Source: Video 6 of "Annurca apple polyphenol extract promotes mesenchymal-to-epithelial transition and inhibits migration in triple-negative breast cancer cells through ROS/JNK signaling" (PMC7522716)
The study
The authors grow human triple-negative breast cancer cell lines (MDA-MB-231 and MDA-MB-468) to confluence, scratch the monolayer with a pipette tip, add APE at different doses or none, and follow the cell-free gap by live imaging to test what the extract does to cell migration.

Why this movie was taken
It is one of a dose series in MDA-MB-468, a basal-like line. Here the cells receive APE at 100 µM catechin equivalents, the lowest dose in the series; separate movies show the untreated control and the 200 and 300 µM doses. Single panel, phase contrast, 5x objective, no fluorescent marker; greyscale shows cell outlines and the bare scratch between two cell sheets. Cells are kept at 37 °C and 5% CO2. Images were taken every 20 min; the printed clock runs from 00:00 to 28:00 h:m. Scale bar 200 µm.

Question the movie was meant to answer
How do the wound edges and the cell-free area change over time in MDA-MB-468 cells given this dose of APE?

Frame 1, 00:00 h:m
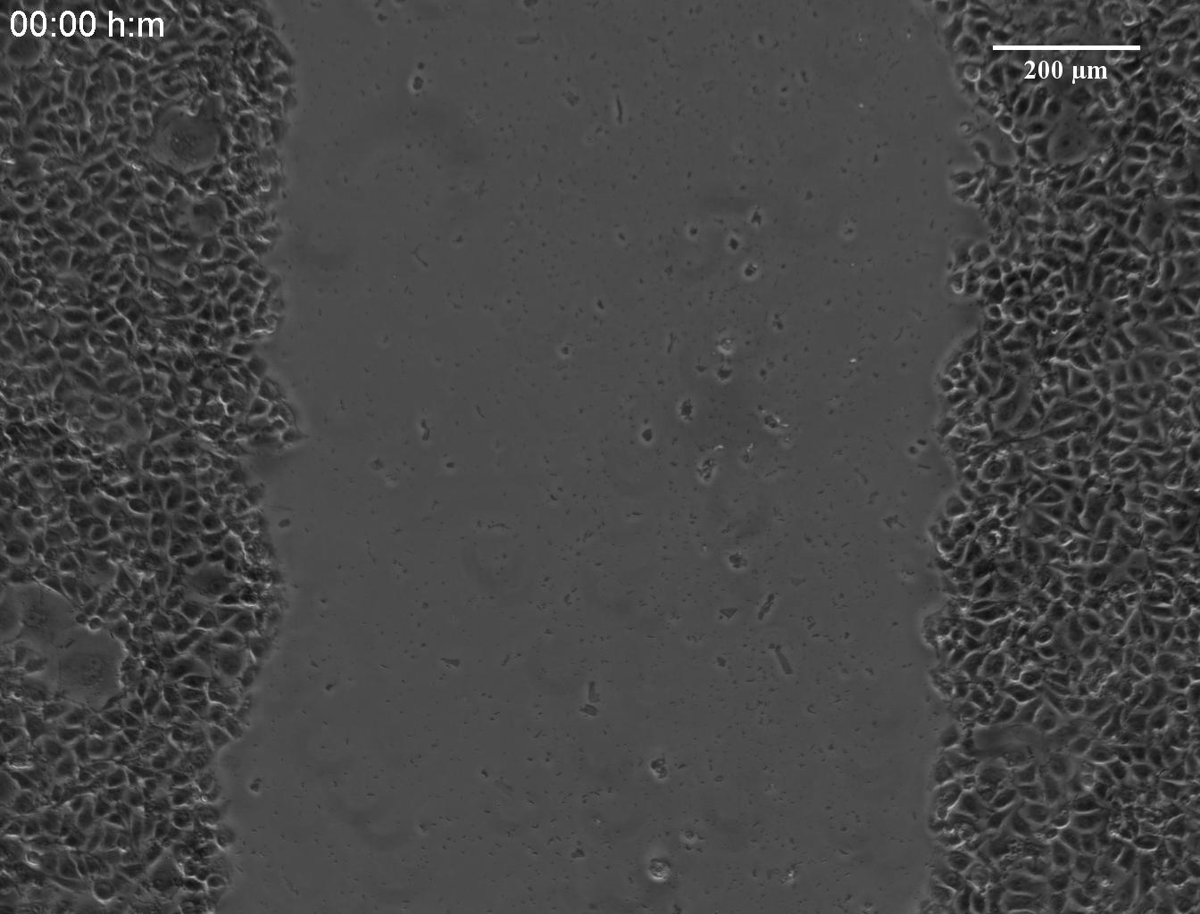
Two sheets of MDA-MB-468 cells, a basal-like triple-negative breast cancer line, face each other across a scratch that has stripped away their neighbours. These cells retain an epithelial habit and E-cadherin [PMC5530912], and here they sit as tightly packed polygons in near-continuous contact, with a few very large, flat cells (probably polyploid giants) among them. In other epithelial sheets, losing neighbours on one side frees edge cells from contact inhibition. Rac-driven actin polymerisation then pushes lamellipodia onto the bare substrate, integrin adhesions supply traction, and cadherin junctions transmit the pull to the rows behind. MDA-MB-468 cells carry amplified, overexpressed EGFR [PMC2841141], which can feed this motility. Division can also add cells, so closure is not a pure measure of migration.

The experiment asks whether the lowest APE dose, 100 µM catechin equivalents, leaves that programme running, slows it or harms the cells. The control and higher-dose movies are needed to assign any effect to the extract.

At time zero the gap is roughly 870–970 µm wide, about 920 µm on average, and holds only scattered debris and a few loose cells. Both margins are ragged, as tearing would leave them, with compact border cells and no clear broad lamellipodia. The sheets look intact, so migration has not visibly begun.

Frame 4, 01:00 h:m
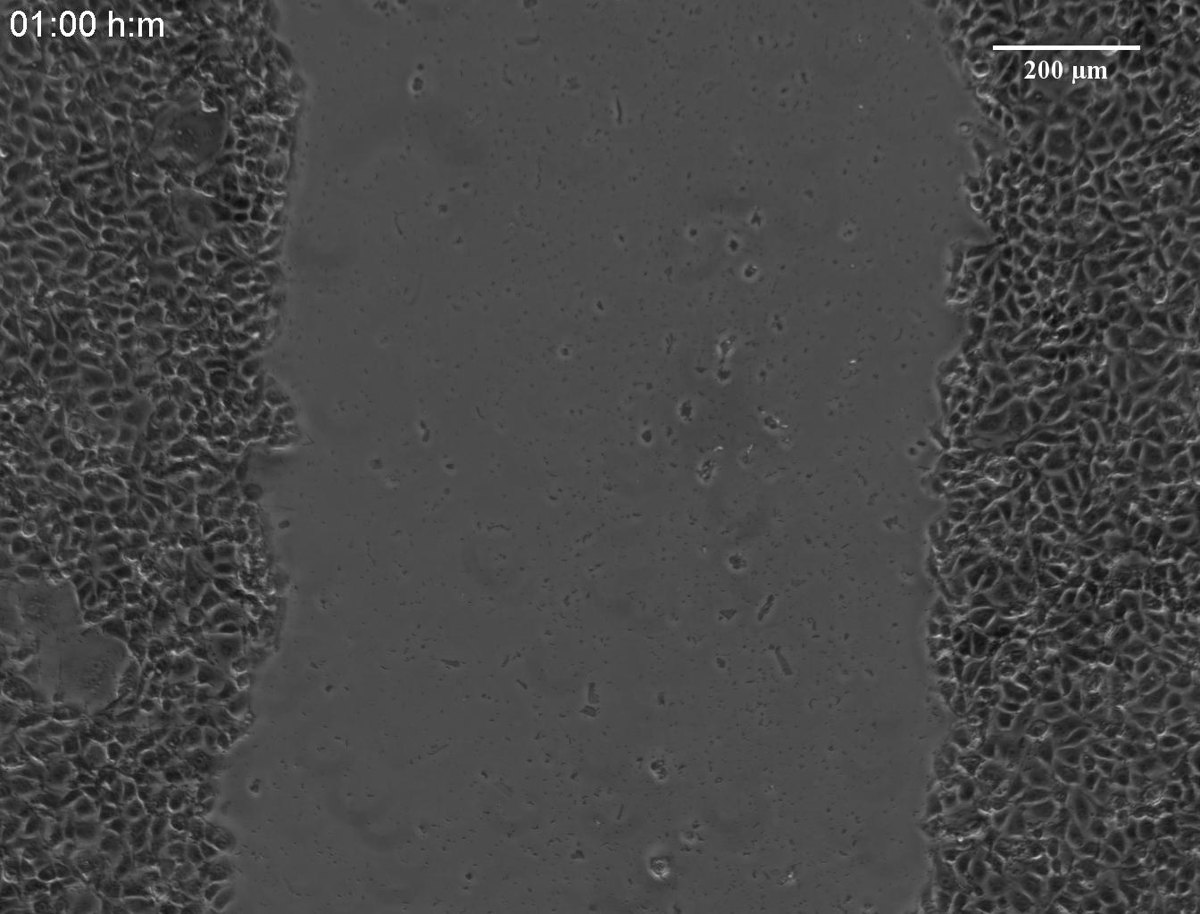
In this first hour the two sheets rearrange internally almost without advancing. Cells behind both margins change shape and swap positions from one 20-min image to the next, so the monolayer is crowded but not jammed, and its motility machinery is working. That movement has barely turned into directed travel: the average gap narrows by only about 10 µm, and the tongue of cells on one margin keeps its place. No broad lamellipodia or leader cells are evident.

Near the top of the opposite margin, the border pulls back slightly, by about a cell width at most, and several protruding cells are drawn into a more compact edge. Actomyosin contraction after the loss of neighbours is a likely cause, with cadherin junctions holding the cells together.

In other epithelia, edge cells often need an hour or more to polarise, so a lag can occur without any drug. The untreated movie of this line, however, already narrows by roughly 30 µm in its first hour. APE may therefore contribute to the slow start, although one field per condition cannot decide it. The sheets remain attached, with no widespread rounding or detachment to suggest early toxicity.

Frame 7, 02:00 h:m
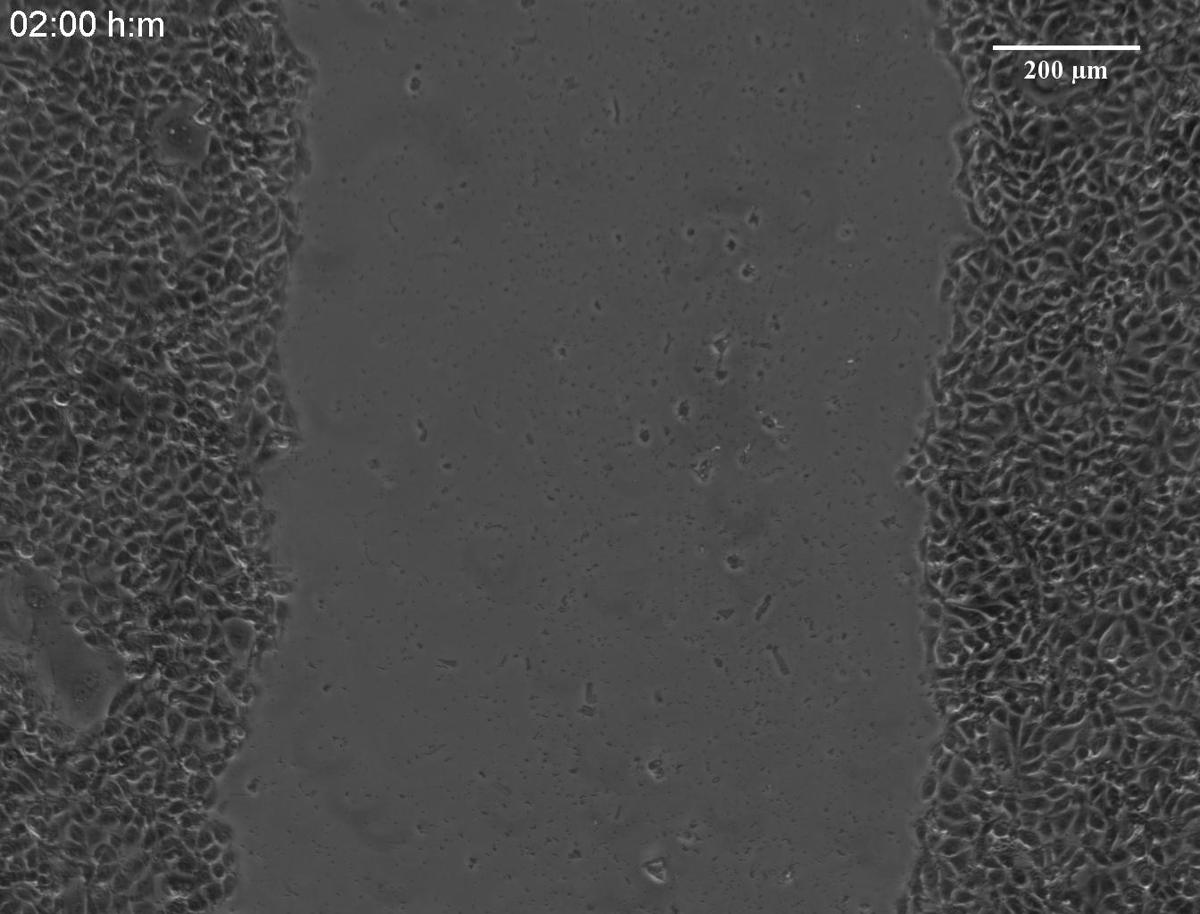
Both sheets have begun to advance, slowly and unevenly, so the early lag is giving way to directed movement. Most border segments gain about 10 µm, and the fastest stretches gain up to roughly 30 µm. The recess near the top of the opposite margin fills in, so the earlier pull-back was only temporary, and the notch beside the tongue of cells also shrinks. Preferential filling of concave edges could reflect tension along the border or pressure from the crowded cells behind.

Midway along that same margin, a few small cells form a pointed cluster that protrudes into the gap, taking in loose cells that lay just outside the edge. Some cells behind the border have lengthened toward the gap, probably under traction. Lamellipodia are still not resolved.

Deep in the other sheet, the giant flat cells narrow as neighbours press around them, showing that the sheet is still fluid. Migration therefore starts at this dose; only the control can show whether it is slowed.

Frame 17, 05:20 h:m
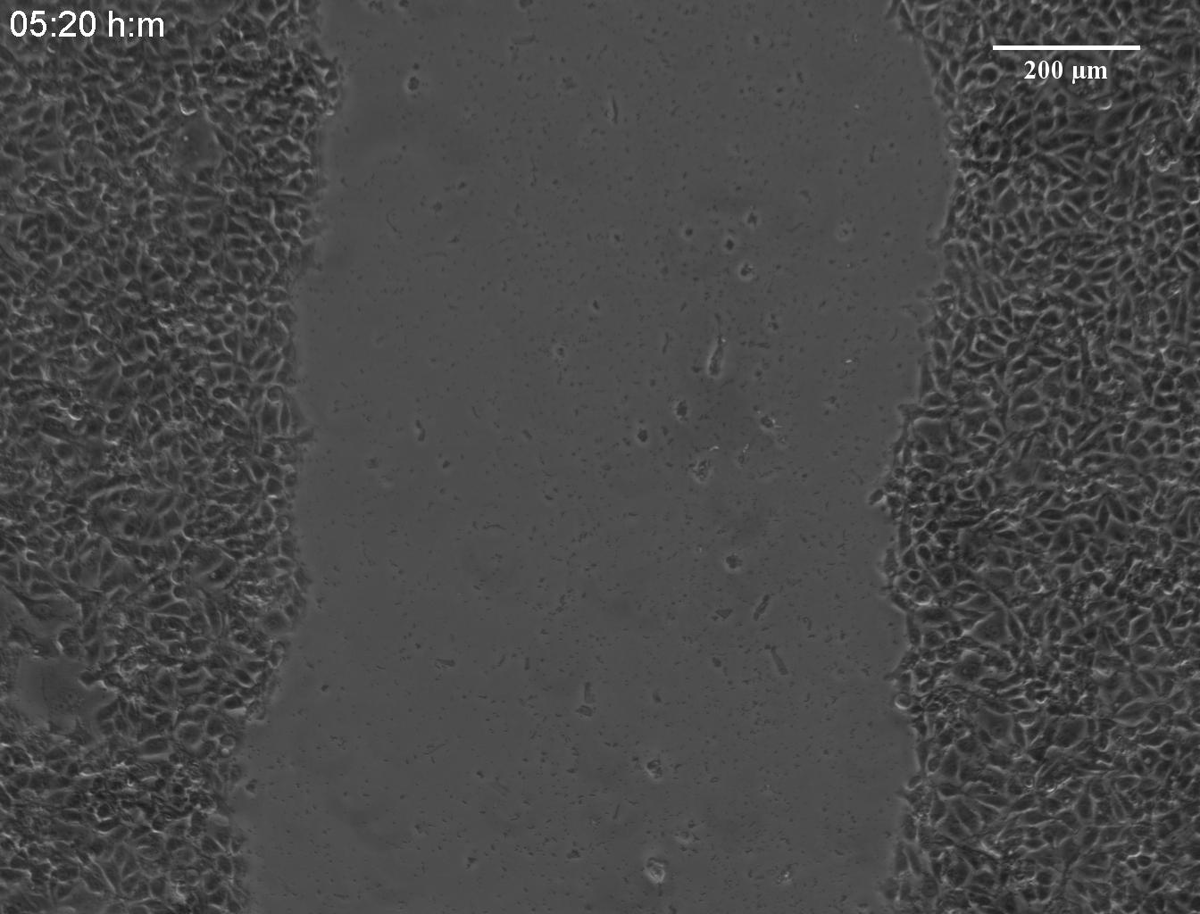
Both sheets now move inward as cohesive fronts, turning the earlier uneven start into sustained collective migration. Each margin gains roughly 10–50 µm over these 3 h 20 min, or about 3–15 µm/h. The gap falls to around 800–900 µm, with no clear acceleration. The pointed cluster is carried forward about 40 µm with its neighbours but never breaks away, as expected if cadherin junctions bind border cells to the rows behind. Broad lamellipodia remain unresolved.

Behind the advancing border opposite the giant cells, some cells look larger and flatter, so spreading probably relieves crowding and supplies part of the advance; division could also contribute. One giant cell that had narrowed broadens again, so that squeezing was reversible. Loose cells in the gap change shape but barely travel, leaving closure to the sheets.

Cells remain attached and motile at this APE dose, without widespread rounding or loss, but partial slowing cannot be judged without the control.

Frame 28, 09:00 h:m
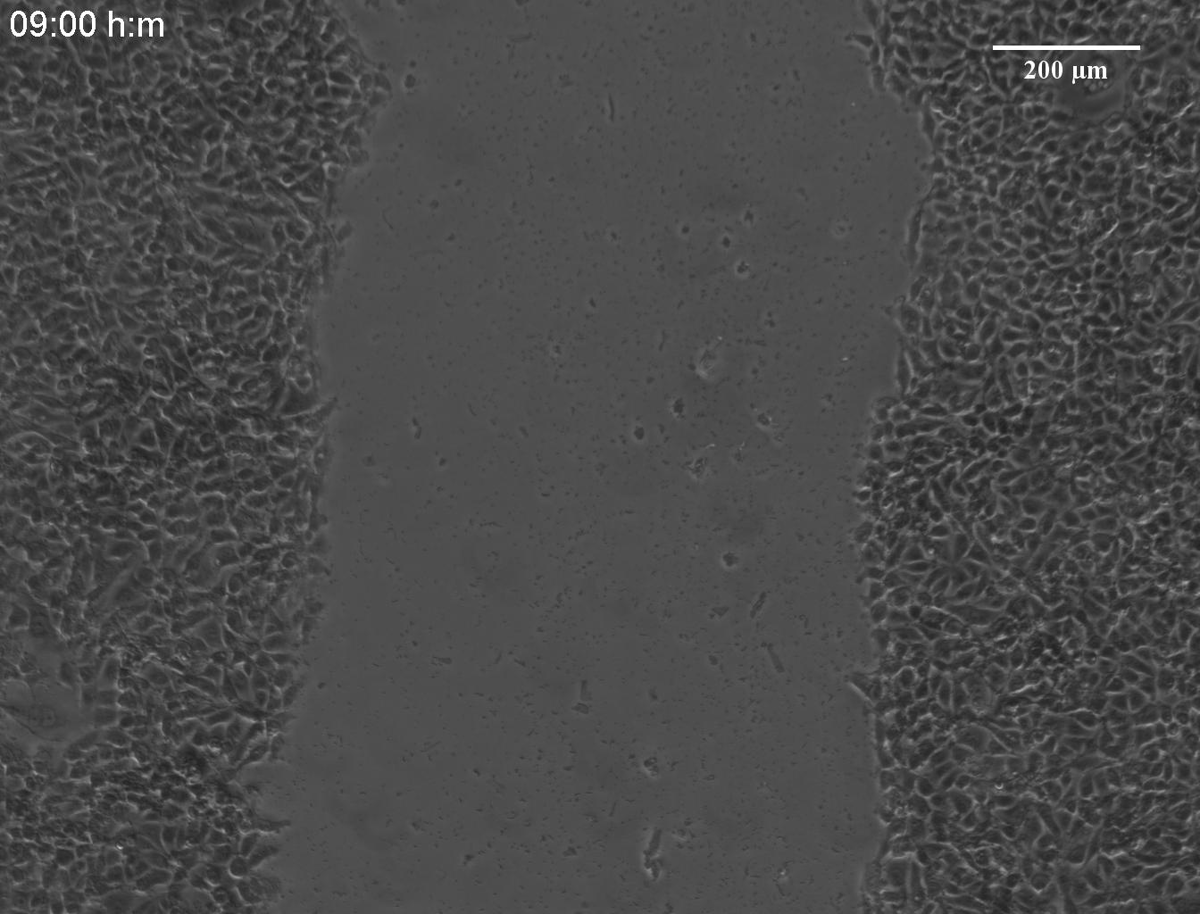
Both sheets keep migrating as cohesive fronts. Most border segments gain about 15–50 µm in 3 h 40 min and the fastest reach roughly 60–70 µm, or about 5–19 µm/h. The gap narrows to around 690–820 µm, with no burst and no stall. The fastest advance is where a bulge of the giant-cell sheet faces an advancing part of the other, so local differences in drive persist.

The pointed cluster no longer stands out because neighbouring cells have drawn level. In the recess above it, very elongated cells lie along the border from about 06:00. This alignment suggests tension along the concave edge, probably from contractile actomyosin, although phase contrast cannot show a cable. Elsewhere, single border cells extend short spikes into the gap, and many cells behind the giant-cell sheet's edge are stretched toward it, consistent with traction.

Loose cells still change shape without travelling far. The sheets remain attached, so this APE dose has not halted migration by 9 h; slowing remains untested without the control.

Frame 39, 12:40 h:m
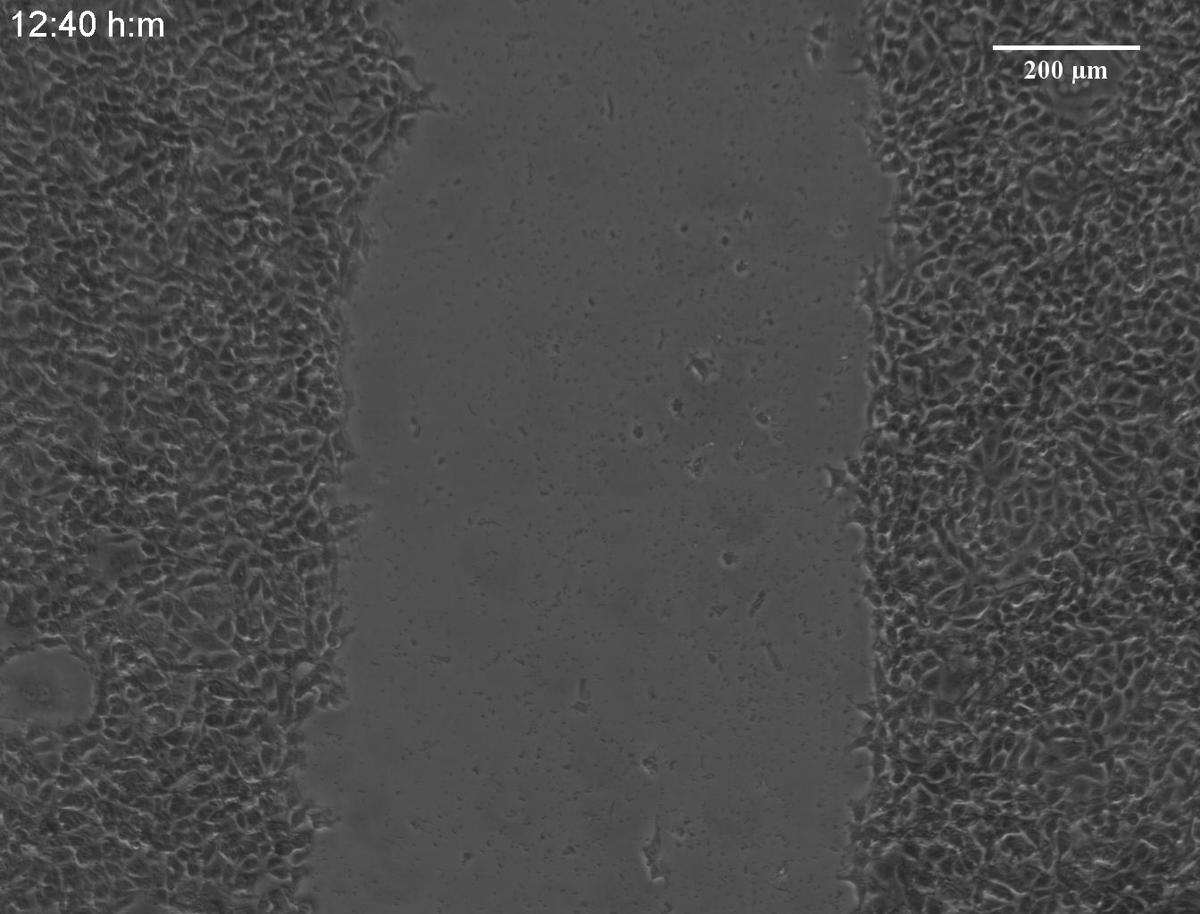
Both sheets keep migrating, and where each border advances now depends strongly on its shape. The giant-cell sheet gains about 25–80 µm in 3 h 40 min, or 7–22 µm/h. The opposite sheet gains 45–70 µm in its upper recess but only about 10–25 µm along most of the stretch below. The gap narrows to roughly 600–760 µm, and the recessed margin is now nearly straight.

As the recess fills, most cells that lay along its border give way to cells angled toward the gap. This fits border tension relaxing as the curve flattens, though crowding behind could also push cells in. Some border cells now extend smooth-edged lobes, probably small lamellipodia.

At the top of that margin, two cells break their contacts one after the other, an exception to the cohesive advance. The first stretches out, is free by about 10:40 and rounds up briefly before spreading again; the second leaves by about 12:20 and settles against it. At 12:40 the pair lies about 70 µm ahead of the border, and another border cell sends a long process toward it. Junctions can therefore give way locally. One giant cell has rounded into a broad disc, still embedded among its neighbours.

No slowdown or widespread cell loss appears at this APE dose.

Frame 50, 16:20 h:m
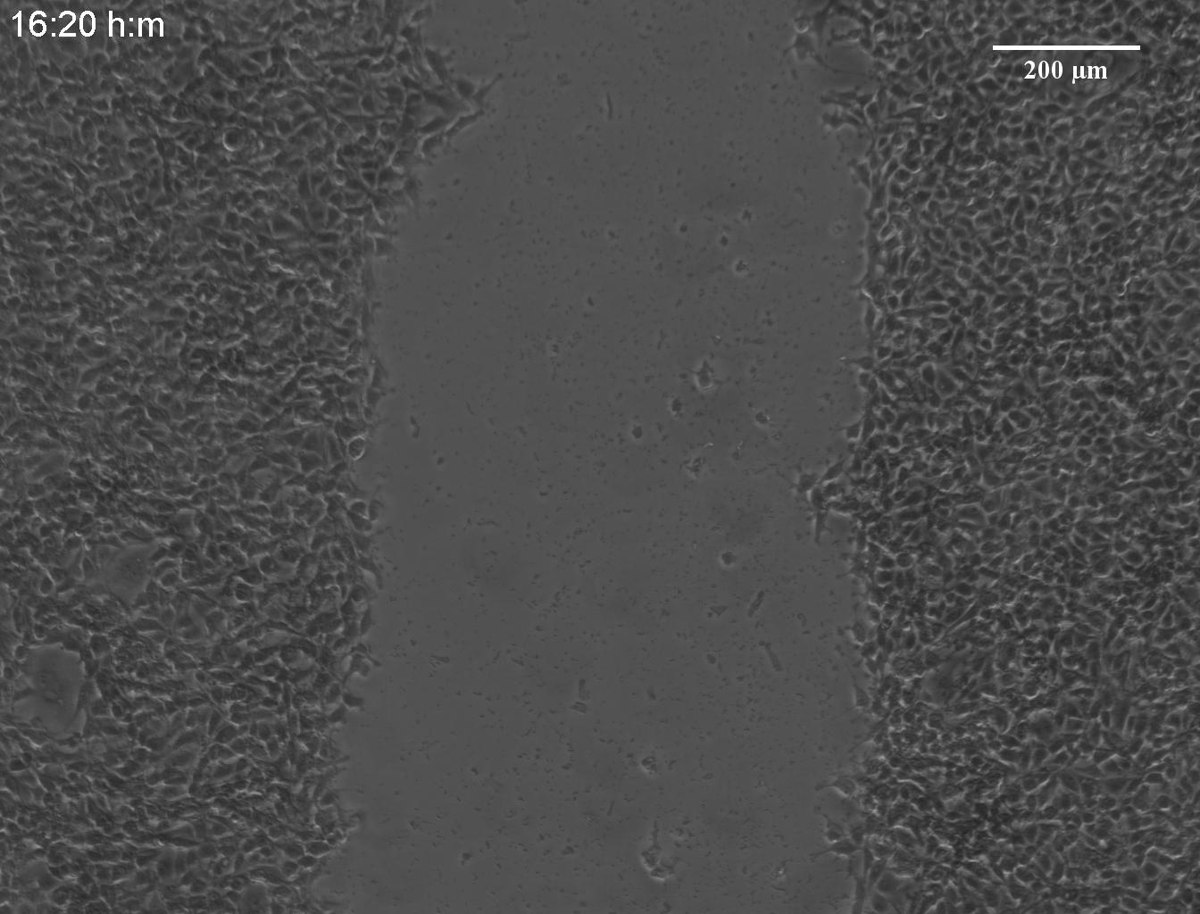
Advance is now concentrated in a few protruding fronts, while the stretches between them barely move. Over 3 h 40 min the tip of the giant-cell sheet's upper bulge gains about 60–70 µm, and a notch lower on that margin fills by a similar amount; elsewhere this sheet gains roughly 15–45 µm. The opposite margin gains 30–50 µm near its top but almost nothing along several lower stretches. The gap is now about 475 µm across at the upper bulge and 600–700 µm elsewhere.

The pointed cluster re-forms. A spiky, branched cell extends roughly 40 µm by about 14:40, then its tip slows while neighbours gather behind it. It stays tethered, so it is probably acting as a leader, pulling through junctions. At the top, the pair that had left the sheet is reached by about 14:40 by a single border cell stretched to over 100 µm, still attached behind by a thin strand. The sheet itself has not caught up: by 16:20 it sends spikes toward the group, leaving smooth space between them.

The disc-shaped giant cell becomes narrower and angular again, consistent with changing forces inside the sheet. One border cell rounds up brightly from about 13:20 to 14:20 and has spread again by 15:00, which fits division better than death, though separate daughters are not clear. Migration continues at this APE dose.

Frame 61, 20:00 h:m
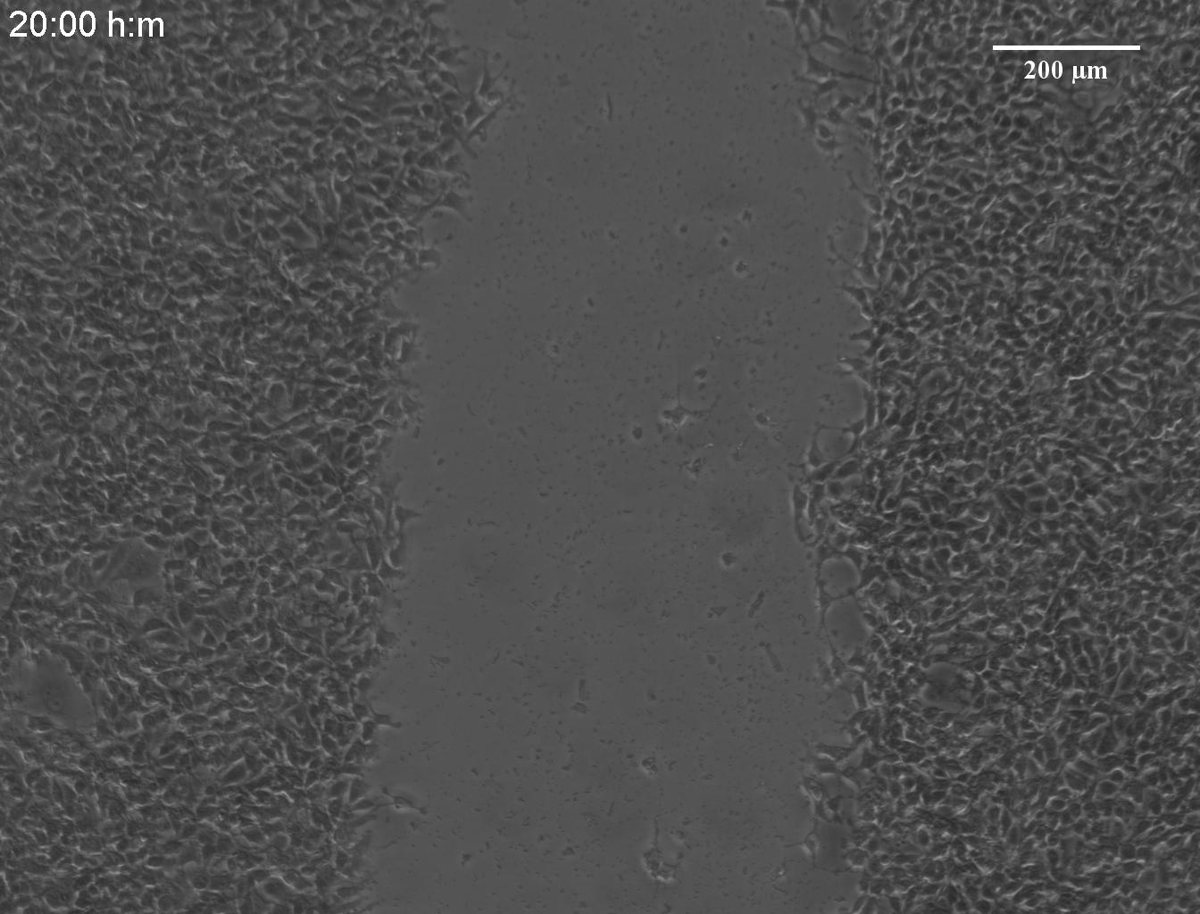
The migrating sheets redistribute their advance: fronts that led earlier slow while their neighbours catch up. Over 3 h 40 min the tip of the giant-cell sheet's bulge gains only about 20–35 µm, while the recessed flank below it gains roughly 55–65 µm. On the opposite margin, the pointed cluster's tip barely moves, and cells gather beside it to form a broader front. The leader is probably held back through its junctions.

That margin's stalled stretches now move their outer rim forward by roughly 25–50 µm, but mainly by bridging. Border cells send out spikes on either side of small recesses, and from about 19:00 slender cells arch from one spike to the next. By 20:00 two smooth areas below the cluster are fully enclosed. Their formation from open recesses makes cell-free windows more likely than lamellae, although thin lamellae inside cannot be excluded. Near the top, thin strands likewise tie scattered outer cells to the sheet. The dense rows behind hardly move, so the rim is running ahead of the sheet.

The gap is now about 400 µm at the bulge and 520–610 µm elsewhere. One loose cell crawls several tens of micrometres and extends thin processes. Closure continues at this APE dose, without widespread cell loss.

